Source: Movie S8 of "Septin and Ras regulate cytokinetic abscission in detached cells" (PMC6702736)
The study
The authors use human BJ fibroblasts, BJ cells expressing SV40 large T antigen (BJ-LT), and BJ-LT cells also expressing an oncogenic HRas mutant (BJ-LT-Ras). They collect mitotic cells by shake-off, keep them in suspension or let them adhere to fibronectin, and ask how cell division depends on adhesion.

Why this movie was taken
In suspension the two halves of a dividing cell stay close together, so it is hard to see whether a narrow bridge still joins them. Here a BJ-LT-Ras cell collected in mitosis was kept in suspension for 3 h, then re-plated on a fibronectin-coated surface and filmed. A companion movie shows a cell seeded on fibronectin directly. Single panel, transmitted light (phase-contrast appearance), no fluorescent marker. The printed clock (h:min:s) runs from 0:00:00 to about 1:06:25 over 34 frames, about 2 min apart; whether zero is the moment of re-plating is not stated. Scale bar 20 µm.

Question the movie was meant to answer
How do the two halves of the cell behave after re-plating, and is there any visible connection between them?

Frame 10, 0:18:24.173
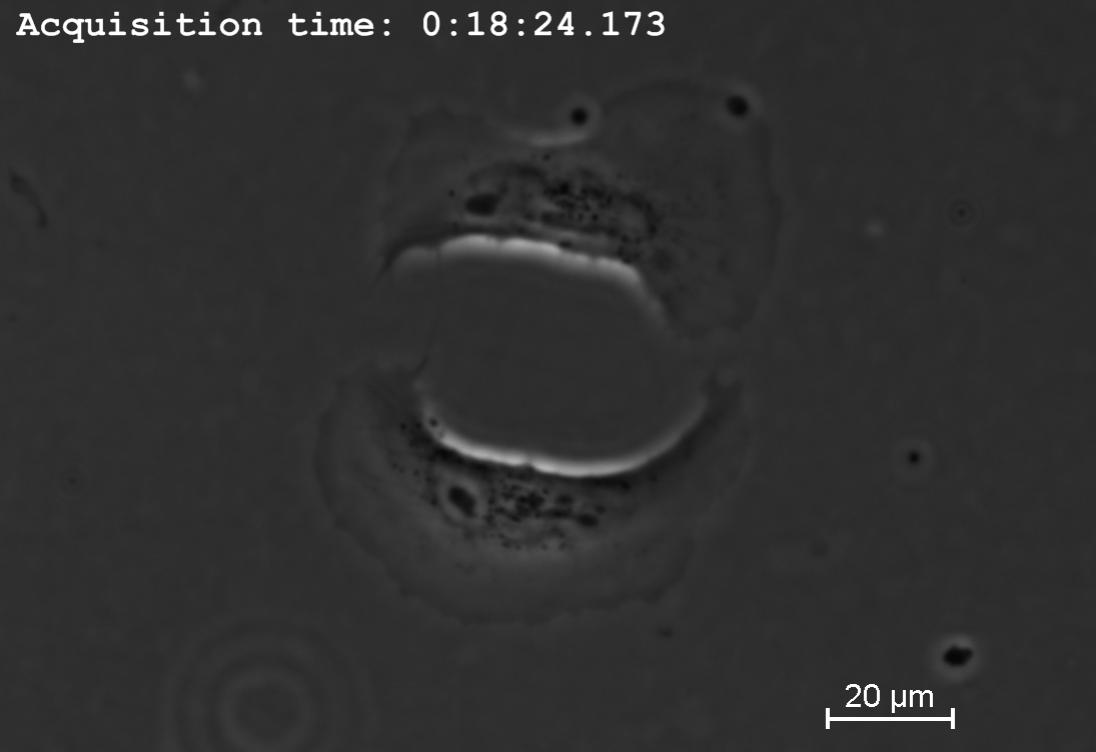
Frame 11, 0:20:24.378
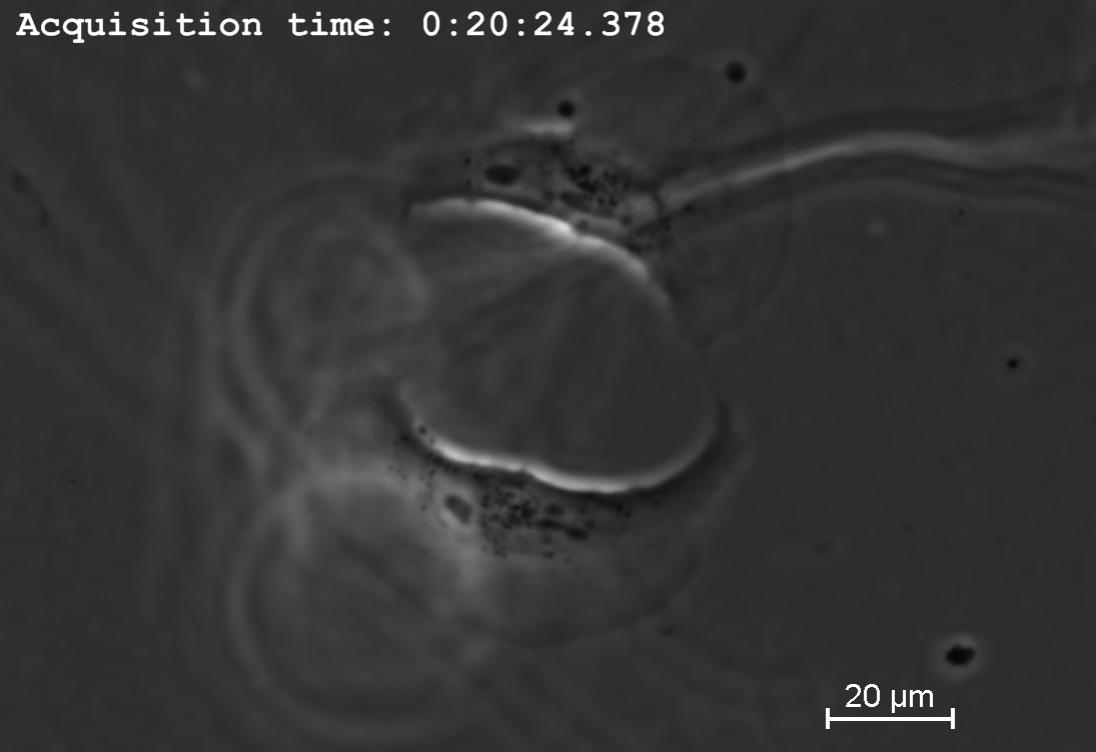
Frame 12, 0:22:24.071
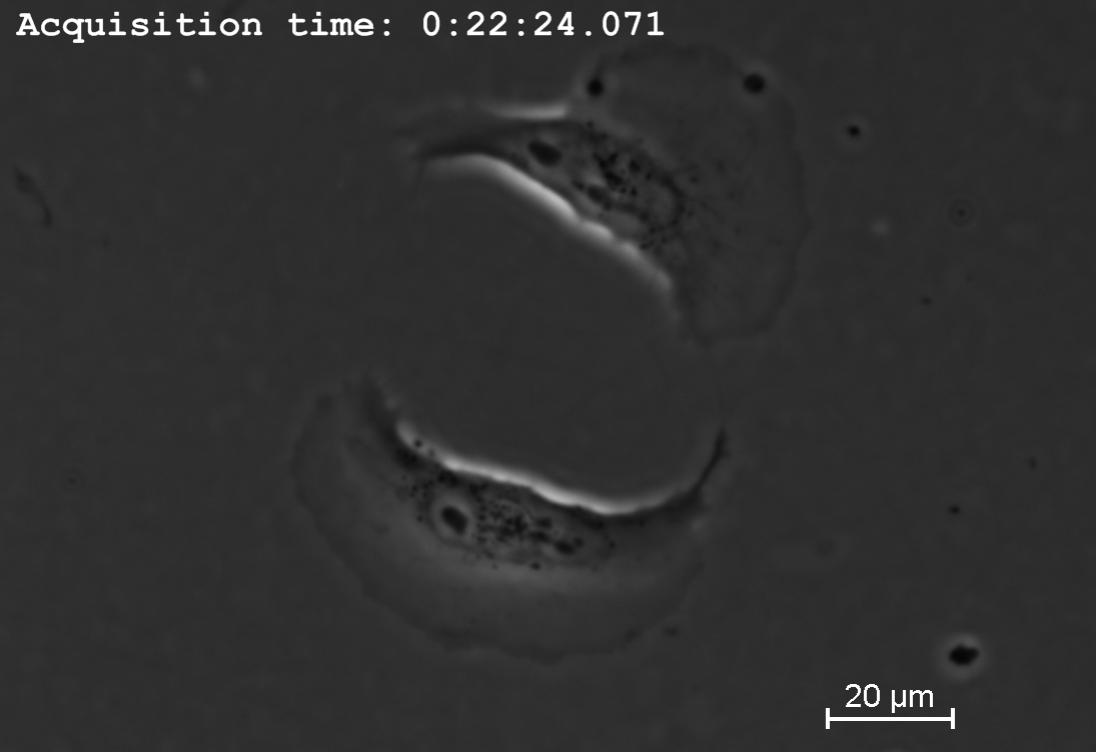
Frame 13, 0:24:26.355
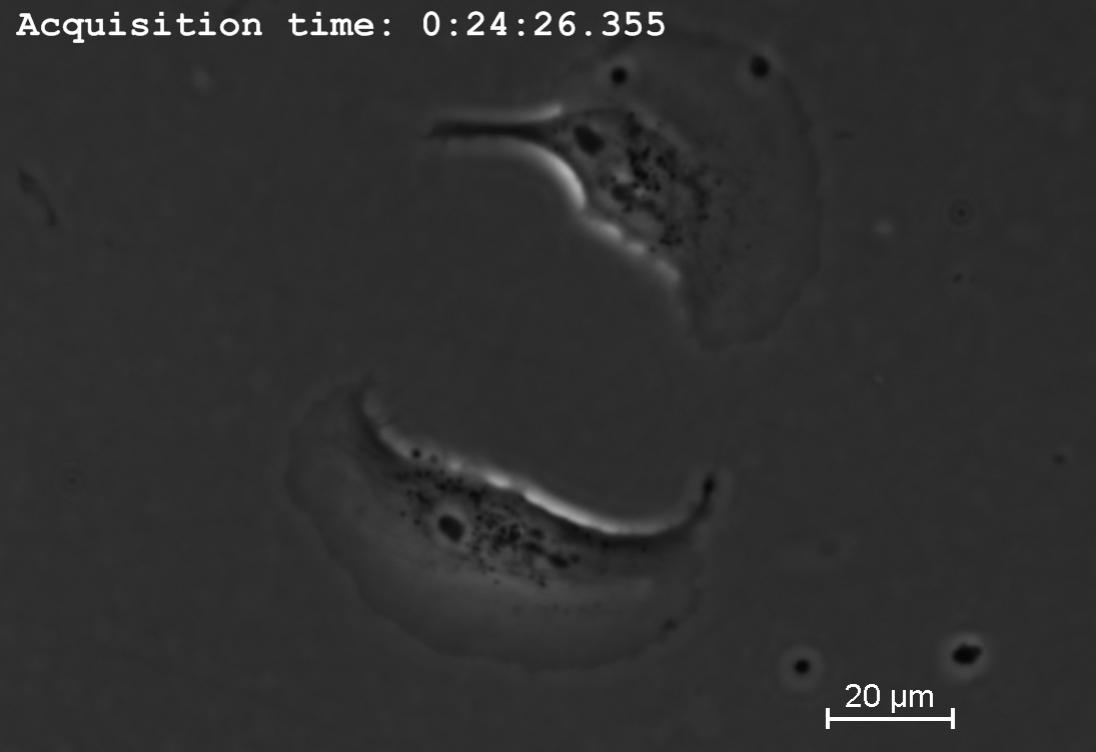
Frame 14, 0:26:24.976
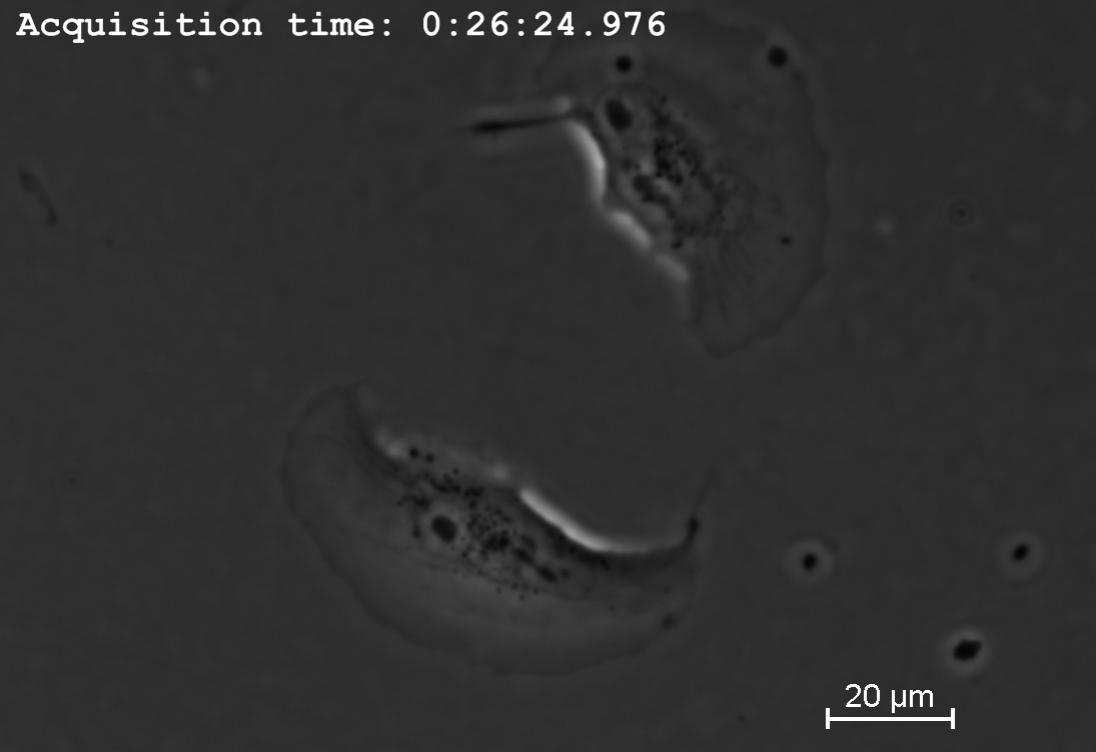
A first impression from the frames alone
Disconnected sisters turn in the same sense and stay closely matched in angle for about 40 min. Frames: the rim of each cell swings clockwise as displayed by roughly 180-200°. Rough rim-chord angles (read by eye from the sheets, about ±10°) for lower/upper cell are 16/45° at 24 min, 72/82° at 34, 104/98° at 42, 130/120° at 50, 153/162° at 58 and 202/206° at 66. After the upper cell's head start, the two stay within about 10° of each other, although no tie is visible after 22:24. The pair therefore keeps near two-fold rotational symmetry, whereas sisters are usually expected to be roughly mirror images. Inference: shared inherited polarity, intrinsic actin chirality, or similar cells relaxing from the same starting geometry could each produce this. One pair cannot separate them.

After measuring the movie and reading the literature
Separated sister cells wheel the same way
In the one re-plated pair filmed, both sister cells turn about half a circle in the same direction after they separate, but their matching is no closer than two steady turners would show by chance, so nothing here proves that the sisters share a programme.

In 1 of 1 re-plated pair, 2 of 2 sisters wheel the same way. What is missing comes first: there is no second re-plated pair, no marker and no inhibitor, and the one comparison with a non-sister gave the sisters no clear advantage.

Each crescent-shaped cell carries a bright rear edge that gives its orientation. Segmentation shows each turning 198 degrees clockwise as displayed between 18 and 66 min, at 4.0 and 3.7 degrees per minute. The upper cell leads by up to 30 degrees at first; from 32 min they agree to 5.9 degrees on average and about 10 at most. Attached debris does not rotate, and the cell interior turns too. The upper cell is cut by the frame edge in mid-run. A faint arc joins the pair until about 24-26 min, slightly later than the first reader thought.

Two cells turning steadily at similar rates stay aligned without any link. Shuffling one cell's steps matches as well in 34% of trials; after 32 min, a window chosen afterwards, it is 5%. More tellingly, 20-min stretches of the sisters differ by 10.7 degrees at the same time, 10.2 at mismatched times, and 12.2 against an unrelated turning cell in S9. The close angles therefore need not mean sister-specific timing. These windows overlap and come from few cells.

The simplest account begins with posture. At release the upper cell's tail is on the left and the lower cell's on the right, fronts at the other ends, and both turn away from the tail. That much is seen in two cells. That posture causes the turn is inferred, drawing on models in which a lopsided rear locks a crawling cell into turning. Why the tails were opposite is unknown.

Of two other testable pairs, one agrees. In S2 both sisters turn clockwise, by 41 and 58 degrees, mostly while still bridged, so release is not required there. In S9 one sister wanders while the other turns 18 degrees clockwise and then about 35 back; a third cell also reverses. Four of four cells turning clockwise in S8 and S2 leaves handedness open, but S9 argues against a general rule, and the display may be mirrored. Chiral actin order is known in human fibroblasts.

The source passages say only that cells migrate apart. Fig. 4 stops as turning begins, and Fig. 5 has fixed images only. Older 3T3 sister work, recalled but not found, may be closer. What remains is one clear example of a known kind of turning.

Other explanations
(1) Intrinsic handedness (about 20%). For: 4 of 4 cells in S8 and S2 turn clockwise as displayed (only 2 independent pairs); chiral actin order exists in human fibroblasts (PMC9922260). Against: in S9 the left sister's rim wanders (27 to 16 to 35 to 21 deg), the right sister's lower rim turns +18 and then about -35 deg, and the partly visible third cell about -26 and then +51. The display may be mirrored. (2) Inherited sister polarity or layout (about 10%). For: angles within about 10 deg for 34 min. Against: same-time windows match no better than mismatched or the non-sister turner. (3) Residual thread or mutual mechanical influence (about 7%). For: faint arc to about 24-26 min; lamellae meet at about 60-66 min. Against: no thread seen afterwards, while turning goes on; faint threads could be missed in phase contrast. (4) Outside cue, flow or stage (about 3%). Debris sweeps through at frame 11, near onset. Against: attached debris does not rotate and the cells point in opposite directions.

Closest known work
Nearest paper opened: PMC5705165 (passages), a model of motile cells that move in circles once the rear loses axial symmetry. Same: persistent turning of a crescent-shaped cell. Different: single cells in a keratocyte-based model, no sisters. What is left as new is only one example of two just-separated human sisters turning in the same sense. PMC9922260 (passages): human fibroblasts on circular islands show handed actin swirling, anti-clockwise by default and clockwise after some perturbations; not free sister pairs. PMC4201089 (passages): opened for a lead to Albrecht-Buehler's sister work; it cites other work of his and did not help. Openings only: PMC6432717 (chiral swirling); PMC6396918 (keratocyte pairs turning before collision). From memory, searched for and not opened: Albrecht-Buehler 1977 on whether daughter 3T3 cells are mirror images; it may already cover related sister tracks.

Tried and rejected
Stage rotation: rejected. Threshold artefact: rejected. Rim remodelling alone: unlikely, since the interior also turns. Step-by-step coupling over the whole run: not supported. Sister-specific matching: not supported by mismatched-time and non-sister windows. The other S9 cells match S8 worse (left sister 33 deg, right 49), which speaks for like turners resembling each other, not for sisterhood as such; S9 sisters differ from each other by 22 deg. Limits: windows overlap and come from one pair, and the non-sister turner gives one 20-min window from an edge-cut cell. Universal handedness: not supported by S9. S2 rims, frames 14-28: upper 163 to 204 deg, lower 82 to 140; the upper first moves back to 153. S1, S10 and S11 gave no clean isolated pair.

